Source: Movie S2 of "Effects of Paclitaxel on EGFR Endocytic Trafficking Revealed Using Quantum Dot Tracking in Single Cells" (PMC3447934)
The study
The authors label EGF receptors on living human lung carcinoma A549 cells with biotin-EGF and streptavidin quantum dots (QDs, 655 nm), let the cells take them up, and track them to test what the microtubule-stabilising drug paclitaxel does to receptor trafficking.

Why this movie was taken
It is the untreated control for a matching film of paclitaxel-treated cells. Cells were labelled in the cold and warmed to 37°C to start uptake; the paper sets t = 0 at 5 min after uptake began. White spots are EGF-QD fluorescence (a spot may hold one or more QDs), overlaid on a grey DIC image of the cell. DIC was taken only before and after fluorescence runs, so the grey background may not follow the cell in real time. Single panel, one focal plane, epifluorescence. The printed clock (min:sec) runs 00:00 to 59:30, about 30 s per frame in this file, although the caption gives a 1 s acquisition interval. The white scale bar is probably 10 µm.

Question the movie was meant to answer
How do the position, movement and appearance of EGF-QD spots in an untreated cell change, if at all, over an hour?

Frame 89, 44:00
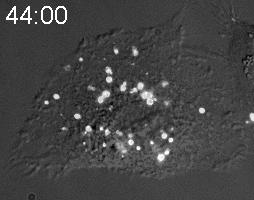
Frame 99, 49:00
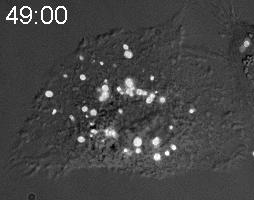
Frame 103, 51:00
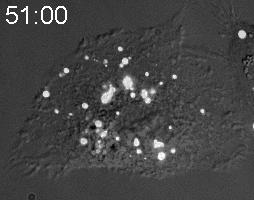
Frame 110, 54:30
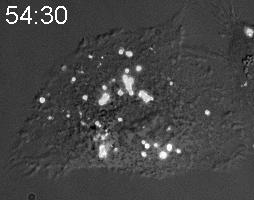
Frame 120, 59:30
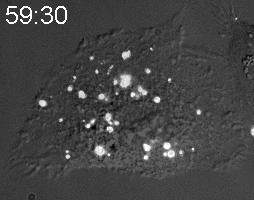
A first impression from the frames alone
A late, fixed gathering site forms above the nucleus and repeatedly reforms after partly dispersing. Seen: from about 49:00 to 59:30 a large multi-endosome body occupies nearly the same place (51:00, 52:30, 56:00, 57:30, 59:30). Between these times it partly opens into an arc or forked chain (54:00, 54:30) and then reforms within about 1-2 µm, if the scale bar is 10 µm. The arms of the fork point to the same place. This qualifies the notes' statement that cargo never gathers: it does not gather wholly, but one site becomes a recurrent hub late in the hour. Established: dynein concentrates maturing endosomes near the microtubule-organising centre. Inference: the site may be the centrosome or a late-endosome/lysosome cluster, with members still able to leave.

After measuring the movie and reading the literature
Late endosome cluster briefly loosens, then regathers
In one untreated cancer cell, several EGF-carrying vesicles gather at a steady spot beside the nucleus about 48 minutes into the film, loosen once for a minute or two and close up again, while neighbouring spots also hold vesicles for long periods, so this looks like ordinary clustering of late endosomes.

What cannot be tested comes first. This is one untreated cell, in one focal plane, with no label for centrosome, microtubules or lysosomes. Why vesicles gather here is therefore inferred.

The gathering site is real. Around pixel (126,83), the display brightens from about frame 95, and in frames 99-120 this is the most filled place in the field, occupied in 22 of 22 frames. Its peak stays within about 1.2 µm, if the bar is 10 µm, in 26 of 26 frames, while the whole pattern drifts by at most 2.6 pixels in total. Drift and repeated frames do not explain it.

The loosening is real too, once. Vesicles form a chain or arc (frames 98-101), draw together (102-107), spread (108-112) and are compact again from 113-114. The largest bright patch drops from 135 to 39 pixels, then returns to 137, and the same event appears at all three thresholds used; no second one does. Brightness at the centre fell to about 70%, so the site never emptied. "Repeatedly" is not supported.

Is this one special hub? The evidence is mixed. At ordinary thresholds (60-80), four or five other places were occupied for longer, up to 81 frames against 35 here. At the strictest thresholds (100-110) the apex lasts longest. Its lifetime is also cut off by the end of the film. The right neighbour built a larger merged body at frames 89-90 and then loosened, and 5 of 7 other sites showed a drop and recovery in size at one or more thresholds. The apex is best called the brightest of several perinuclear holding places, with vesicles there since about frame 79. The single paclitaxel film has long-held sites that are peripheral and dimmer.

The simplest reading is clustering of late endosomes and lysosomes. In other control cells, the paper finds most EGF-QDs overlapping LAMP-1 by 45 minutes, and LAMP-1 gathered at one perinuclear site. Its motion data only partly help: about 60% of late control motion is constrained or sub-diffusive, yet super-diffusion grows over the hour. The centrosome could lie under the apex; the film cannot say. Some members must be neighbours rather than one fused vesicle, since they separate, and overlap in depth remains possible.

The paper prints this cell's end state and perinuclear aggregation, but none of figures 2-6 shows the cycle. The nearest opened paper reports EGF-QDs collecting beside the nucleus in A549 cells and an endosome confined in restricted areas; another describes vesicles held in, and released from, a perinuclear cloud. What remains new is one event at one site in one cell.

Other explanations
1) Centrosome/MTOC hub. Untested. For: control microtubules radiate from a centre near the nucleus; the apex is the steadiest site (26/26 frames within 4.6 px) and longest at thresholds 100-110. Against: the right and left sites are occupied as long or longer at 60-80, and the left and lower sites are nearly as steady (24/26 within 4.5 px). About 25% that it lies on the centrosome; compatible with the best explanation.
2) Chance overlap in projection of confined endosomes. Untested: single-plane epifluorescence with clipped display. For: members reappear as separate spots. Against: 22/22 frames occupied. About 15% as sole cause.
3) Drift, focus or overlay artefact. Against: at most 0.72 px per frame, no duplicated frames, displayed signal steady at 241-273 thousand units. Under 5%.
4) Inert mass. Against: it opens into separate spots. Under 3%.
5) ER or vimentin retention in the perinuclear cloud: plausible, untested.

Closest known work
Nearest opened: PMC5546484, EGF-QD in HeLa and A549: almost all endosomes juxtanuclear by 60-120 min, and a live HeLa endosome confined in two restricted areas, jumping between them. Left as new: one multi-vesicle site loosening and regathering in place, seen once. PMC3447934 (source, opened): same cell, perinuclear aggregation, one-site lysosome gathering; no site dynamics. PMC4930482 (opened): perinuclear vesicle cloud as a meeting hub with restrained, releasable vesicles, EGF vesicles entering it; other cell lines, films of about 5 min, no local cycle in passages read. PMC7889693 (opened): dynein-driven EGF endosome movement to the perinuclear region, early times. Abstract only: PMC8316374 (ER tethering of endolysosomes by SNX19), PMC8186482 (tethering and kiss-and-run of late endocytic organelles).

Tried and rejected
Drift and duplicated-frame checks: nothing. Rotation null (each frame's perinuclear spots turned independently): maximum mean about 48 against 124 observed, but earlier windows also beat it (86-111), so it shows only that vesicles persist. First dip test missed the apex event because it read pixel (125,86); its cycles at 5 other control sites and 10 of 14 paclitaxel sites (lower threshold) may be single vesicles moving. Repeated by component size at three thresholds and eight sites: apex 1 event at every threshold; 5 of 7 others at least one, of which 1 (left) in all three but not as one shared event. Threshold sweep went partly against "not special": apex is longest at 100-110. Occupancy at the end of the film is cut off, so late sites' lifetimes are underestimated. Spot counting at the apex gave no clean merge/split count. Member exchange was not tracked at 30 s intervals: ambiguous.

